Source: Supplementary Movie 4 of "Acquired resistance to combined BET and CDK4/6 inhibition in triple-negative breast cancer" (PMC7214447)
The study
The authors treat human triple-negative breast cancer cells with the BET inhibitor JQ1, the CDK4/6 inhibitor palbociclib, or both, and study how the cells respond. Part of the work is live imaging of SUM159 cells for 48 h, starting immediately after drug addition.

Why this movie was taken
It is one of a set of example movies of individual cells under DMSO, JQ1, palbociclib or the combination; this one shows JQ1 alone. Green is H2B-GFP (histone, marks chromatin); red is membrane-TdTomato (plasma membrane). Single panel, widefield-type inverted microscope, 20X objective, 4 z-steps of 0.5 µm, one image every 10 min. The printed clock is hours:minutes after treatment, from 32:00 to 39:20; each time point seems to be repeated over several video frames. The legend says an arrow marks the cell of interest. No scale bar is seen in the first and last frames. The JQ1 dose for this imaging is not stated.

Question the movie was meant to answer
How do the chromatin and the membrane of the followed cell behave over this period in JQ1, and does the cell divide normally or not?

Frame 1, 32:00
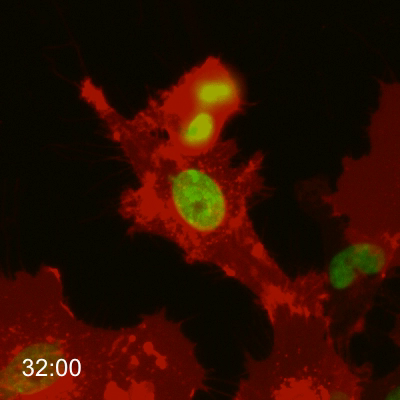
These are SUM159 triple-negative breast cancer cells after 32 h in JQ1. JQ1 occupies the acetyl-lysine pockets of BRD4 and other BET proteins, displacing them from chromatin and lowering transcription of many genes, including those needed for cell-cycle entry and mitosis. H2B-GFP reports how chromatin is packed and divided; membrane-TdTomato shows whether the cell rounds up, furrows and separates. Normally the chromosomes condense, align and segregate, then a cleavage furrow leaves one nucleus per daughter. The movie tests whether that sequence still works with BET proteins inhibited.

The large central cell is in interphase: it is spread and anchored by long processes and fine retraction-like fibres, and its oval nucleus holds uneven chromatin around a dark region, probably a nucleolus. A small nub on the nuclear edge may be a bleb or micronucleus. Pressed against it is a thicker, more rounded body with two compact, bright H2B masses. These could be recently separated daughters, one binucleate cell or two overlapping cells; blur from its height hides any boundary between them. A neighbour's nucleus is deeply bent or bilobed, so nuclear shape already varies, though one frame cannot tie that to JQ1. No arrow is visible yet, so the followed cell remains uncertain.

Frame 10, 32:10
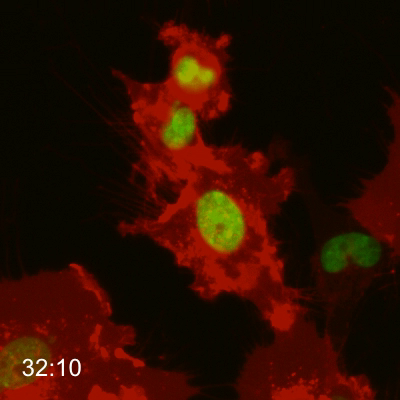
The paired H2B masses now look more like the nuclei of two daughter cells flattening after mitosis. Within ten minutes the thick body they shared has spread into ruffled, blebby lobes, and the nuclei have moved apart, with the outline narrowing on one side between them. This is probably cortical tension relaxing while actin pushes out new edges and adhesions re-form. Cytoplasm still seems to join the two, so a late intercellular bridge, a binucleate cell or simple overlap all remain possible.

The lower nucleus now shows mottled chromatin, consistent with decondensation, though flattening into focus would also reveal texture. It carries a small nub, and the outer nucleus is clearly bilobed. That could reflect uneven segregation or an envelope still rounding out; neither can be assigned to JQ1 from this movie alone.

The large central cell stays in interphase. Its nucleus moves away from the pair as its edges remodel, and fine retraction fibres mark where membrane has withdrawn. Its nuclear nub is less prominent but persists as a slight bulge at the same place on the edge.

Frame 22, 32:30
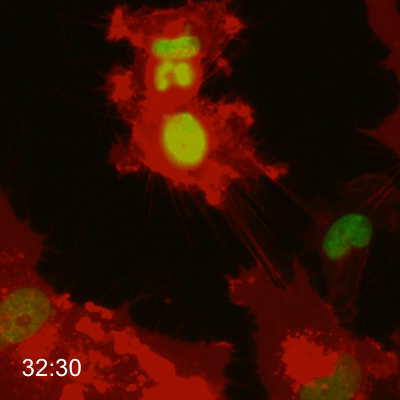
The large central cell is hauling itself toward the pair, probably by myosin-driven contraction that breaks adhesions on its far side. The two bodies first pull apart, leaving retraction fibres across a clear gap, which shows they are separate cells. Within the next ten minutes the central cell withdraws from its neighbour, trailing long fibres, and presses against the pair again. Its thickened body holds a slightly smaller, smoother H2B nucleus. This could be early mitotic rounding, but a faint nucleolus-like spot persists and no chromosomes are resolved, so contraction lifting the nucleus out of focus is likelier. The nub on its nuclear edge stands out again at 32:20 and 32:30, so it is a lasting feature of this nucleus.

The paired nuclei swing round and come together instead of continuing apart. That weakens my reading of separating daughters and favours a shared cytoplasm, although bridged daughters could also re-converge. One nucleus is bar-shaped and the other deeply cleft; their lobed shapes at 32:20 argue for deformed interphase nuclei rather than a metaphase plate.

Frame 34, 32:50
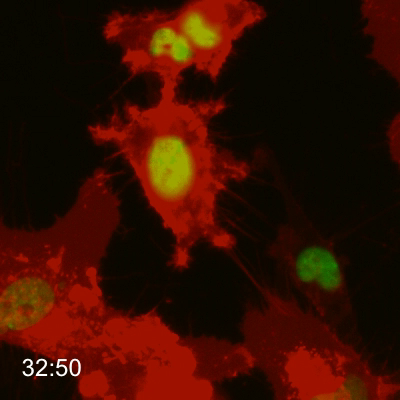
The large central cell re-spreads within ten minutes and keeps crawling, and at 32:40 its nucleus again shows mottled chromatin and a nucleolus-like dark region, so the smooth look at 32:30 was height and focus rather than early mitosis. The cell first draws away from the pair, leaving only thin strands across the gap. By 32:50 it has narrowed and a thick stalk joins the two bodies, most simply a protrusion that has re-established contact. Its H2B is brighter and smoother again at 32:50, with the dark region still faintly visible; contraction raising the nucleus explains this, but early prophase cannot be excluded. Because thin strands persisted, I was too firm in calling these bodies separate cells: a fine cytoplasmic bridge left from an earlier division remains possible, though no such division has been seen.

The paired nuclei slide and turn past each other within one spread body with no visible furrow, which adds some support for a binucleate cell. One remains deeply lobed around a dark gap and the other becomes kidney-shaped, as expected of pliable interphase nuclei under cytoskeletal force. Neighbours also move, so motility clearly persists in JQ1.

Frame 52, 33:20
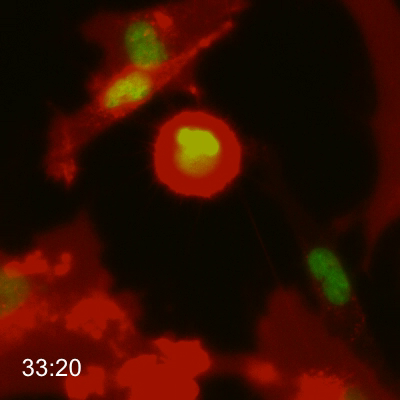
The large central cell has entered mitosis, so BET inhibition has not stopped it from reaching M phase after about 33 h. Within ten minutes of 32:50 it pulls in its protrusions and becomes a smooth sphere tethered by radiating retraction fibres. In other cells, CDK1 drives this by dismantling adhesions and raising RhoA–myosin cortical tension against osmotic swelling. H2B first becomes a bright, featureless mass, then by 33:20 a compact, lobed, off-centre clump above a dimmer rounded region. This fits condensed chromosomes gathering in prometaphase; the dim part is probably chromatin at another height, so misalignment cannot be judged yet. Early apoptosis also rounds cells and compacts chromatin, but the unblebbed cortex favours mitosis.

The stalk to the pair is gone, making contact between separate cells likelier than a division bridge. The pair's nuclei now lie in differently labelled bodies, one narrow and brightly outlined, the other fainter, so my binucleate reading looks wrong: two overlapping cells fit better.

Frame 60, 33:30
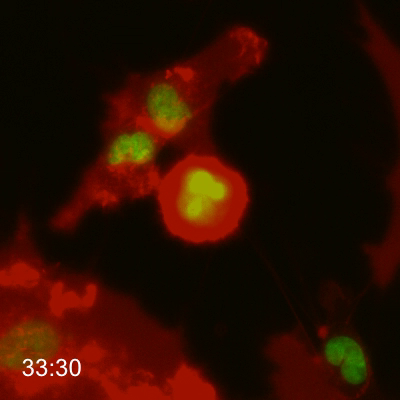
The rounded cell is still in mitosis, probably prometaphase, with its chromosomes not yet gathered into one plate. H2B now marks a large two-lobed clump and a smaller, separate clump opposite it, where only dim chromatin lay at 33:20. Kinetochores capturing spindle microtubules and being pulled by motors could rearrange chromosomes this way within ten minutes. The smaller clump may be chromosomes that have not congressed, or part of a tilted ring or plate coming into focus. Anaphase is unlikely, as the masses are unequal and the outline stays circular, without elongating or furrowing. The unblebbed cortex still argues against apoptosis. The cell has been round for 30–40 minutes, about the half hour in which the study's DMSO example goes from first rounding to two separate daughters. That leaves it at the edge of a delay, which one control cell cannot settle.

The neighbouring pair spreads and closes on the mitotic cell, touching its cortex. Their nuclei again lie in one broad membrane area, but a fine line crossing it may be a cell border, so overlapping cells remain plausible. The distant neighbour's nucleus folds into a deep cleft, again without mitotic condensation.

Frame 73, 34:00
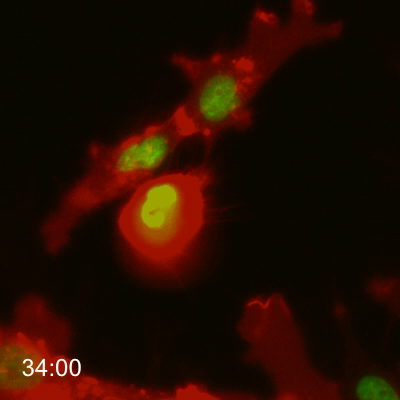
The rounded cell is still condensed in mitosis, and its chromosomes are gathering into one mass. The two unequal H2B clumps persist at 33:40, join into a horseshoe by 33:50, and form a compact body around a small slit at 34:00. This fits microtubule motors drawing chromosomes into a prometaphase ring or tilted plate, so the smaller clump was probably part of that ring or late to congress. A fainter, blurred H2B patch lies beside the mass at 33:40 and 33:50, perhaps stray chromosomes at another height. Saturated H2B hides single chromosomes, so complete alignment cannot be judged.

Between 33:50 and 34:00 the cortex also changes abruptly: the sphere becomes angular, with fine fibres on one side and a blurred bulge on the other. The cell may be elongating for anaphase along a tilted axis, with part of it at another height, or losing mitotic tension and starting to re-spread. No second chromatid mass or furrow is visible, so neither is established. An hour after rounding it has not divided, whereas the study's DMSO example did so within about half an hour, so this mitosis is slow by comparison; one cell cannot assign that to JQ1.

The neighbouring pair stretches apart in opposite directions, leaving a narrow membrane neck, which strengthens the two-cell reading over a binucleate one.

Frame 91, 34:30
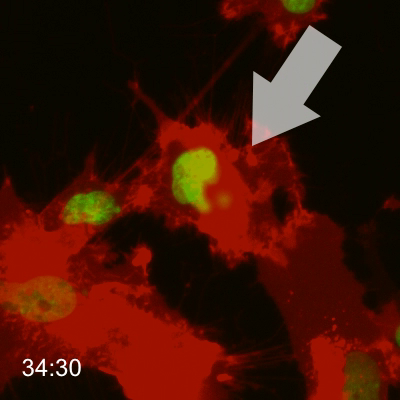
The rounded cell, now marked by the arrow, appears to be leaving mitosis without dividing. Its chromatin stays a compact C-shaped mass through 34:10 and 34:20 while ruffled protrusions break out around the cortex, so the membrane re-spreads before the chromatin loosens. By 34:30 the cell is flattening, and its H2B is partly mottled within one large, notched nucleus, as expected when CDK1 activity falls, chromatin decondenses and adhesions re-form. A faint, blurred H2B patch lies in the mouth of the C at 34:20, and at 34:30 a small, faint body sits beside the nucleus, probably a micronucleus from stray chromosomes.

I see no paired chromatid masses or furrow, so my suggestion of anaphase elongation at 34:00 now looks wrong. Mitotic slippage and failed cytokinesis both remain possible, as a brief segregation could be missed between images or hidden by height. Chromatin stayed condensed for 80 minutes or more, against about half an hour from rounding to two daughters in the DMSO example, which is a mitotic delay by that comparison. In other triple-negative breast cancer work, BET inhibitors lower LIN9, lengthen mitosis and cause multinucleation (PMC5672896); that link is only a guess here.

The bodies of the neighbouring pair have moved apart, but a sheaf of fibres still trails from the departing partner, so some connection between them may remain.

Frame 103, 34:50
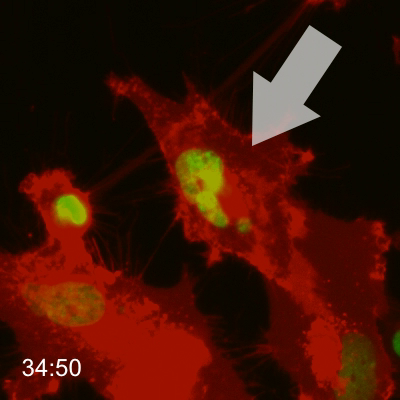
The arrowed cell has returned to interphase without dividing, and it now holds one misshapen nucleus. Its H2B loosens from a solid mass at 34:30 to mottled chromatin with dark gaps by 34:50, as expected when mitotic phosphorylation is reversed and the envelope re-forms. The cell meanwhile flattens and extends a long process, so its adhesions are recovering too. The nucleus has a broad lobe tapering into a knobbly tail, probably because the envelope sealed around chromosomes that had not gathered into one compact disc. The small H2B body beyond the tail is now sharper and separate, which favours a micronucleus over a blurred lobe, though a thin link at another height is possible. A second, much fainter body bulges from the flank of the main lobe near the waist, either a bud or another micronucleus. No furrow or second daughter cell appears, so slippage or failed division both still fit.

The left-hand neighbour retracts abruptly by 34:40 and stays narrow, its nucleus compact and bright. Contraction lifting the nucleus is likeliest, since the cell is not spherical; early mitosis or apoptosis remains possible.

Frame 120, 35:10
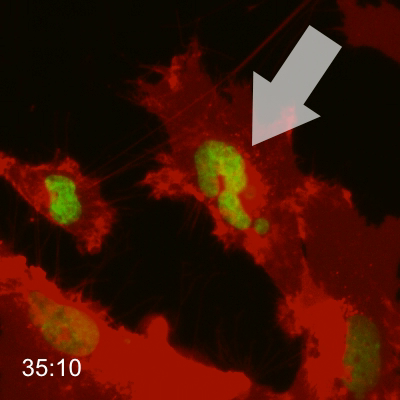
The arrowed cell is consolidating its abnormal mitotic exit: the nucleus appears to keep the layout of its condensed chromatin. By 35:10 the H2B is more evenly mottled, and the main lobe has opened into a horseshoe around a chromatin-poor gap, echoing the C-shaped mass at 34:10–34:20. The envelope probably re-formed around that arrangement. A constriction now marks off the tail, so it may be a deep lobe or a second nucleus; H2B cannot show the envelope. The small round body keeps its place beyond the tail through both time points, strengthening the micronucleus reading, and the fainter body by the waist is now a distinct disc against the main lobe, probably a second one or a bud. A broad ruffled lamella shows adhesion and actin protrusion recovering, still without a furrow.

The left-hand neighbour re-spreads by 35:00, reaches the arrowed cell, then withdraws by 35:10. Its nucleus flattens into a mottled peanut shape, so its earlier brightness was contraction rather than mitosis or apoptosis. The lower cell pulls away, leaving retraction fibres across the widening gap.

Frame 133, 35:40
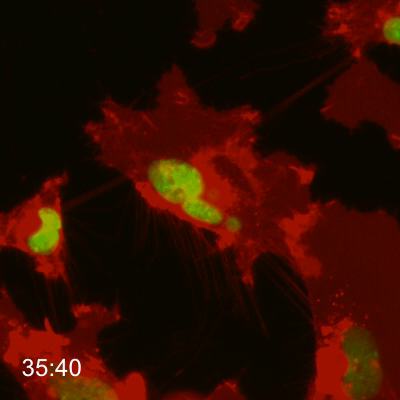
The arrowed cell now crawls with its abnormal nucleus unresolved, so re-adhesion and polarity recover even though division failed. Its ruffled lamella broadens away from the gap by 35:40, and the opposite edge becomes smooth and trails many retraction fibres, as expected of Rac-driven actin protrusion in front and myosin contraction behind. The central gap of the main H2B lobe closes without the nuclear outline growing, so its arms have probably folded together or turned rather than swollen; the constricted tail remains. The small body touches the tail at 35:20–35:30 and then sits slightly apart, so a thin link is still possible. The fainter disc by the waist is present at every time point, which makes a second micronucleus or a bud likely.

The left-hand neighbour contacts the lower cell, then retracts, bending its nucleus into a C. A long, taut membrane thread runs from it past the arrowed cell toward a distant cell, probably its former partner, so the two may still be joined by a tether or an uncut division bridge.

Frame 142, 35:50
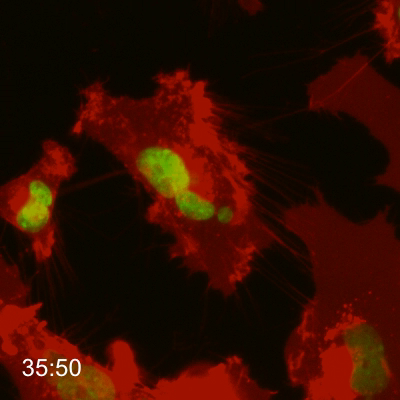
The arrowed cell has reversed its polarity within ten minutes, so the front I described at 35:40 was short-lived. It pulls in the broad lamella that had reached its lower-right neighbour, thickening along that edge and leaving a fan of retraction fibres across the new gap. Ruffles break out on the formerly smooth trailing side. Local RhoA–myosin contraction with Rac-driven actin growth opposite probably explains this; contact with the neighbour may have triggered it, but that is a guess.

The abnormal nucleus rides through this shape change with its layout intact: main lobe, pinched tail, then the small round H2B body, now across a clear gap. That strengthens the micronucleus reading. The second, fainter body still sits against the main lobe near the waist, so it too lasts, though it could be a bud.

The left-hand neighbour's nucleus relaxes from a C to a pinched peanut, again showing its pliability. The long thread persists, but beyond the arrowed cell it is thinner and angled where it meets the pale cell, consistent with a stretched tether, though a division bridge is not excluded.

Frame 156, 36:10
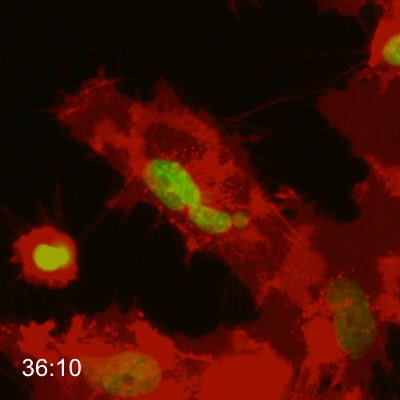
The arrowed cell is still motile and pushes back toward its lower-right neighbour, so its retreat at 35:50 was brief. By 36:00 a thin lamella has covered the retraction fibres and closed the gap, and by 36:10 the cells touch or overlap, probably through renewed Rac-driven actin growth. The nucleus keeps its main lobe and pinched tail. The small body now almost touches the tail again, so "a clear gap" was not lasting, and a faint round H2B body beside the constriction makes a second micronucleus more plausible.

The left-hand neighbour rounds up between 36:00 and 36:10, its bright, curved nucleus becoming a compact, featureless mass while radiating fibres keep the cell anchored. Mitotic entry is now a serious possibility, but the cortex is bumpier than the arrowed cell's was, and this neighbour contracted and recovered before; early apoptosis also remains possible.

As the pale cell retreats, the long thread reaches the bright distant cell beyond it, so a link between former partners stays possible, as tether or division bridge.

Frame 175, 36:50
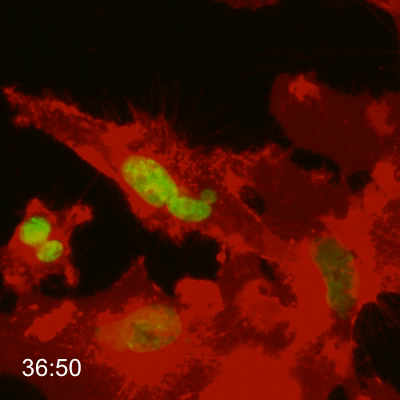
The arrowed cell keeps crawling with its failed-division nucleus unrepaired. It spreads a broad lamella toward the left-hand neighbour by 36:20, then withdraws it within ten minutes, leaving retraction fibres along a taut edge. By 36:50 it has stretched into a long process on one side while overlapping its neighbours on the other, probably through shifting Rac-driven protrusion and myosin contraction. The waist between main lobe and tail stays roughly two-fifths to half as wide as the main lobe, with chromatin signal right across it, so one bilobed nucleus is the simpler reading, although H2B cannot exclude two overlapping ones. The small H2B body separates from the tail's tip at 36:20, then moves round to its side; this mobility favours a micronucleus, perhaps tethered. The fainter body stays beside the waist throughout, partly hidden by the chain at 36:50.

The left-hand neighbour rounds again at 36:40, but by 36:50 it has re-spread with two unequal, mottled H2B lobes. Because it was already peanut-shaped and no furrow appears, mitotic entry now looks unlikely: repeated contraction of a bilobed or binucleate interphase cell fits better. Its re-spreading also weakens apoptosis.

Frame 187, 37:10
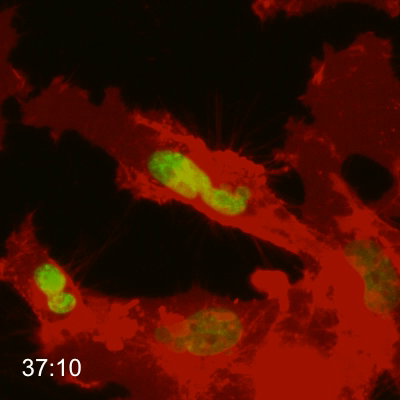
The arrowed cell is polarising again along its long axis, while its failed-division nucleus stays in one connected chain. At 37:00 its long process is narrow and a spike stands up from its free edge. By 37:10 the process has fanned into a thin lamella, probably Rac-driven actin growth. The opposite side bunches into thick ruffles and peels back from the pale cell, leaving retraction fibres across a new gap, as expected of myosin contraction.

The nuclear waist is no wider than before, with chromatin signal still running through it, which fits one bilobed nucleus. The small H2B body stays against the tail's side near its tip. The second, fainter body has left the waist and now lies on the same flank, between the waist and the first body, so two separate bodies are visible at once; each could be a tethered micronucleus or a bud.

The left-hand neighbour crawls away into contact with the lower cell, still stretching thin strands toward the arrowed cell. Its two unequal lobes remain abutting and mottled, again without mitotic condensation. The lower cell's nucleus also shows a small body at its tapered end, perhaps a bleb or micronucleus; its origin was not filmed.

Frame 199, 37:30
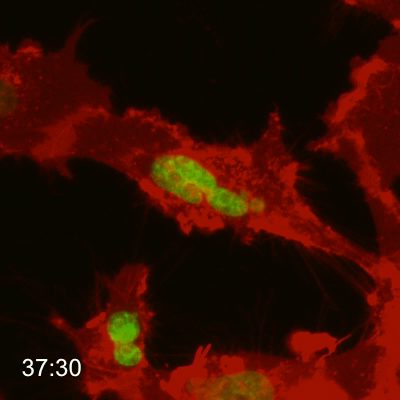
The arrowed cell still carries its failed-division nucleus as a connected chain while the cytoplasm stretches around it. By 37:20 the small H2B body has moved from the tail's side to beyond its tip, and by 37:30 a narrow dark gap separates them. That argues against the fixed bud I considered and favours a micronucleus, though a fine tether could be unresolved. The second, fainter body has slid farther along the tail's flank and now sits close to its tip, so it too is mobile, which favours a second micronucleus over a bleb fixed to one spot. The waist keeps its width and the lobes stay joined, both mottled, with no sign of renewed condensation.

The cell's thin lamella meets or overlaps a distant cell, while its opposite end narrows into a taut process. Fine fibres cross the widening gap toward the lower-right neighbours, consistent with myosin-driven retraction and adhesions that hold.

The left-hand neighbour contracts by 37:20, its H2B compact and bright, then re-spreads within ten minutes as the same two lobes, again contraction rather than mitosis.

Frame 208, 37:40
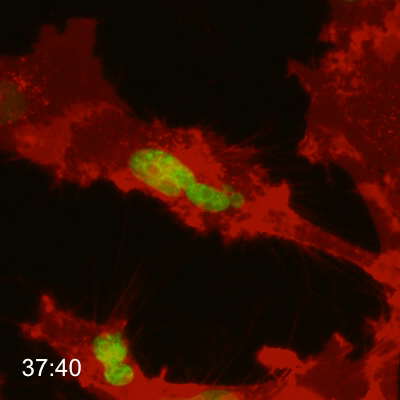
The arrowed cell is pulling its body toward the distant cell that its lamella had reached, and its failed-division nucleus travels as one unit. Main lobe, tail and small H2B bodies shift together by nearly the same amount within ten minutes, while the opposite end stays anchored as a long, taut process. Actomyosin pulling on the nucleus through LINC complexes could do this, though that machinery is not labelled. The side spike collapses into fine retraction fibres, fitting local loss of protrusion.

The lobes still join through a narrow strip of chromatin beside the notch. The small body touches or nearly touches the tail again, so the gap at 37:30 did not last, and the fainter spot is now a distinct round body beside it, which makes a second micronucleus or bud more convincing.

The left-hand neighbour withdraws its upward protrusion, leaving radiating fibres, and extends sideways with its two lobes unchanged. The right-hand neighbour flattens its thick, ruffled edge into a thin, advancing lamella, so motility persists widely in JQ1.

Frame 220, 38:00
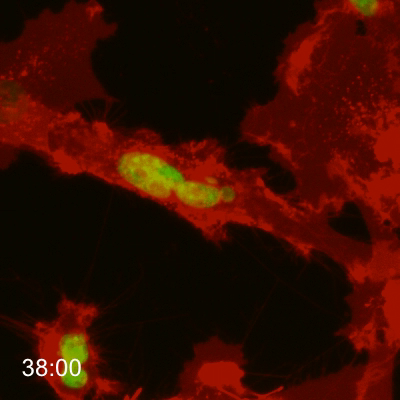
The arrowed cell has been met by its right-hand neighbour, which pushes a thin lamella across the gap within twenty minutes. That neighbour's edge first folds into thick ruffles at 37:50, then a flat sheet runs ahead of them and touches or overlaps the arrowed cell's process by 38:00, leaving cell-free openings between them. This fits Rac–Arp2/3-driven actin growth that becomes stable once new adhesions hold.

The arrowed cell's own long process looks broader, by spreading or by overlap with that lamella. At its other end a small gap bridged by short fibres opens beside the distant cell, so that contact is partly peeling away. The nuclear chain shifts slightly in the same direction as before, still notched and joined. The small body stays at the tail's tip, while the fainter one now lies farther back along its flank and looks flattened. They therefore move independently, which suggests two distinct micronuclei or buds.

The left-hand neighbour contracts again, with its two H2B lobes preserved.

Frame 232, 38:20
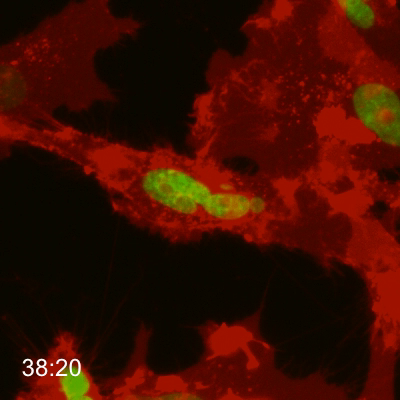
The arrowed cell reverses direction and moves its body toward the right-hand neighbour, away from the distant cell. Its nuclear chain advances steadily in both ten-minute steps, while the end it leaves behind is drawn into a narrow, taut process. Adhesion to the neighbour may give actomyosin something to pull against, but that is a guess.

The neighbour's lamella sweeps over most of the gap by 38:10. By 38:20 its free margin has folded into thick ruffles and a small opening reappears, so the sheet overlaps the arrowed cell but has not sealed against it. This neighbour's nucleus comes into view as a smooth oval, so not every nucleus is misshapen in JQ1.

Main lobe and tail stay joined at the pinch. Rounded chromatin-poor areas are clearer in both, probably re-formed nucleoli, consistent with interphase. The small body remains at the tail's tip, and the flattened one now stands clear of the flank, favouring a micronucleus over a bud.

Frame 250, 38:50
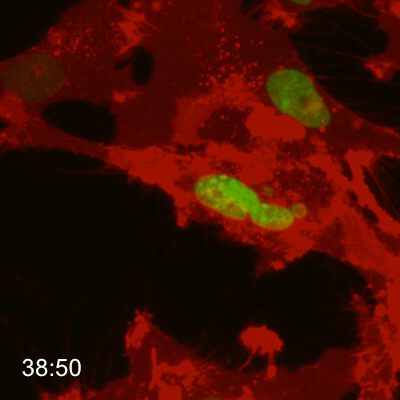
The right-hand neighbour is now migrating as a whole cell rather than only extending an edge. Its lamella refills the gap as a smooth sheet by 38:30, meets the distant pale cell by 38:40 and has narrowed the remaining opening by 38:50. Its nucleus follows in lengthening steps, while the rear becomes a taut arc trailing retraction fibres, as expected of actin growth in front and myosin contraction behind. A dense membrane compartment beside the nucleus, probably Golgi and recycling vesicles, stays on its forward side, suggesting organised polarity in JQ1.

The arrowed cell keeps moving toward this neighbour and faster than before: its nuclear chain advances by almost half its own length by 38:40, then stops, while its trailing process remains anchored. The two nuclei come much closer. Its nucleus stays mottled and in interphase. The bulge below the main lobe largely merges into its outline, perhaps through envelope relaxation or turning, but the pinch to the tail persists. One small body keeps touching the tail's tip; the other stands clear of the flank and drifts back toward the waist, further supporting a micronucleus.

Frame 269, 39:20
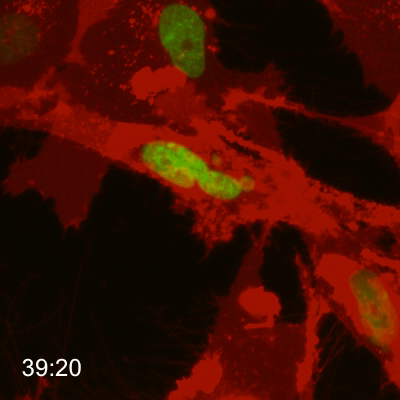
The arrowed cell ends the movie alive, motile and undivided, almost five hours after mitotic exit. Its main lobe, pinched tail and two small H2B bodies persist, one touching the tail's tip and the other clear of its flank. Its mottled chromatin and dark nucleolus-like areas indicate interphase, but H2B cannot tell G1 arrest from cycling. Failed division has probably left it near-tetraploid, though DNA content was not measured.

Its lower edge contracts to a smooth line by 39:10, then ruffles again within ten minutes. The lower cell meanwhile sends up a spiky protrusion that broadens into a thin lamella and reaches this edge by 39:20, probably through Arp2/3-driven actin growth. The right-hand neighbour's nucleus moves past the arrowed nucleus, beyond the general field shift at 39:00, as its sheet closes the openings beside the pale cell.

So this cell enters mitosis, stays there longer than the study's DMSO example and leaves without dividing. Slippage and cytokinesis failure remain possible, and one cell cannot show that JQ1 caused it.

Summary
JQ1 displaces BET proteins from chromatin and so lowers transcription of many genes, including mitotic ones. H2B-GFP and membrane-TdTomato show whether chromosome segregation and cytokinesis still work. At 32:00 the followed SUM159 cell is a spread, crawling interphase cell with one oval nucleus that already carries a small edge nub. It rounds between 32:50 and 33:00, as expected when CDK1 activity raises cortical tension and loosens adhesions. Its condensed chromatin forms two unequal clumps by 33:30, joins into a horseshoe by 33:50 and is compact at 34:00, probably through spindle motors, with a faint patch of chromatin beside it. The outline stays circular to 33:50, and no paired chromatid masses or furrow appear. From 34:10 the cortex ruffles, and by 34:30–34:50 the cell flattens as its chromatin decondenses into one misshapen nucleus. A main lobe, pinched tail and two small H2B bodies, seen from 34:30 and 34:40, persist to 39:20. The cell meanwhile re-adheres, crawls and repeatedly reverses polarity, so motility recovers although division failed. Neighbours also keep contracting and spreading.

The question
The followed cell enters mitosis, is slow there and does not divide. Its chromatin is condensed from 33:00 to 34:20, at least 80 minutes, whereas the DMSO example goes from first rounding to two daughters in about 30. It then returns to interphase as one lobed nucleus with probable micronuclei (34:30–34:50), unchanged in plan at 35:40, 37:30 and 39:20. Its membrane rounds and re-spreads as one cell, without a visible furrow. The movie answers this clearly for the outcome, but only partly for the mechanism. The authors' legend calls it mitotic delay and cytokinesis failure. Without visible anaphase, slippage fits equally well, since saturated H2B, ten-minute intervals and a shallow z-range could hide a brief failed anaphase or furrow. One treated cell against one control cell cannot show that JQ1 caused the failure, though BET inhibitors lengthen mitosis and cause multinucleation in other triple-negative work (PMC5672896). DNA content was not measured.

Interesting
1. Chromatin stays condensed for 80–100 minutes, long beside the DMSO example but short for slippage under spindle poisons, which follows a protracted arrest (PMC4868679). The spindle checkpoint may be weak, or segregation may have failed briefly; in the combination movie two chromatid masses separate in an elongating cell and then re-merge, which is not seen here. The timing is fairly sure, the cause a guess. Cyclin B1 and Mad2 reporters, faster imaging and a nocodazole challenge would separate these.

2. The nucleus seems to inherit the mitotic chromosome layout: the C-shaped mass precedes a horseshoe-shaped main lobe (35:10), and chromatin lying off the main mass (33:40–34:20) may become the small bodies, which later move independently along the tail. I am moderately sure, but the edge nub seen before rounding means some damage may predate mitosis. Lamin, centromere and cGAS markers, tracked from before mitosis, would test this.

3. The left-hand neighbour repeatedly contracts, its H2B turning compact and bright, then re-spreads with the same two lobes (36:40–36:50, 37:20–37:30). This suggests pulsatile contractility in a bilobed or binucleate cell, and I am fairly sure it is not dividing. A RhoA sensor, myosin inhibition and DMSO controls would show the driver and any JQ1 dependence.

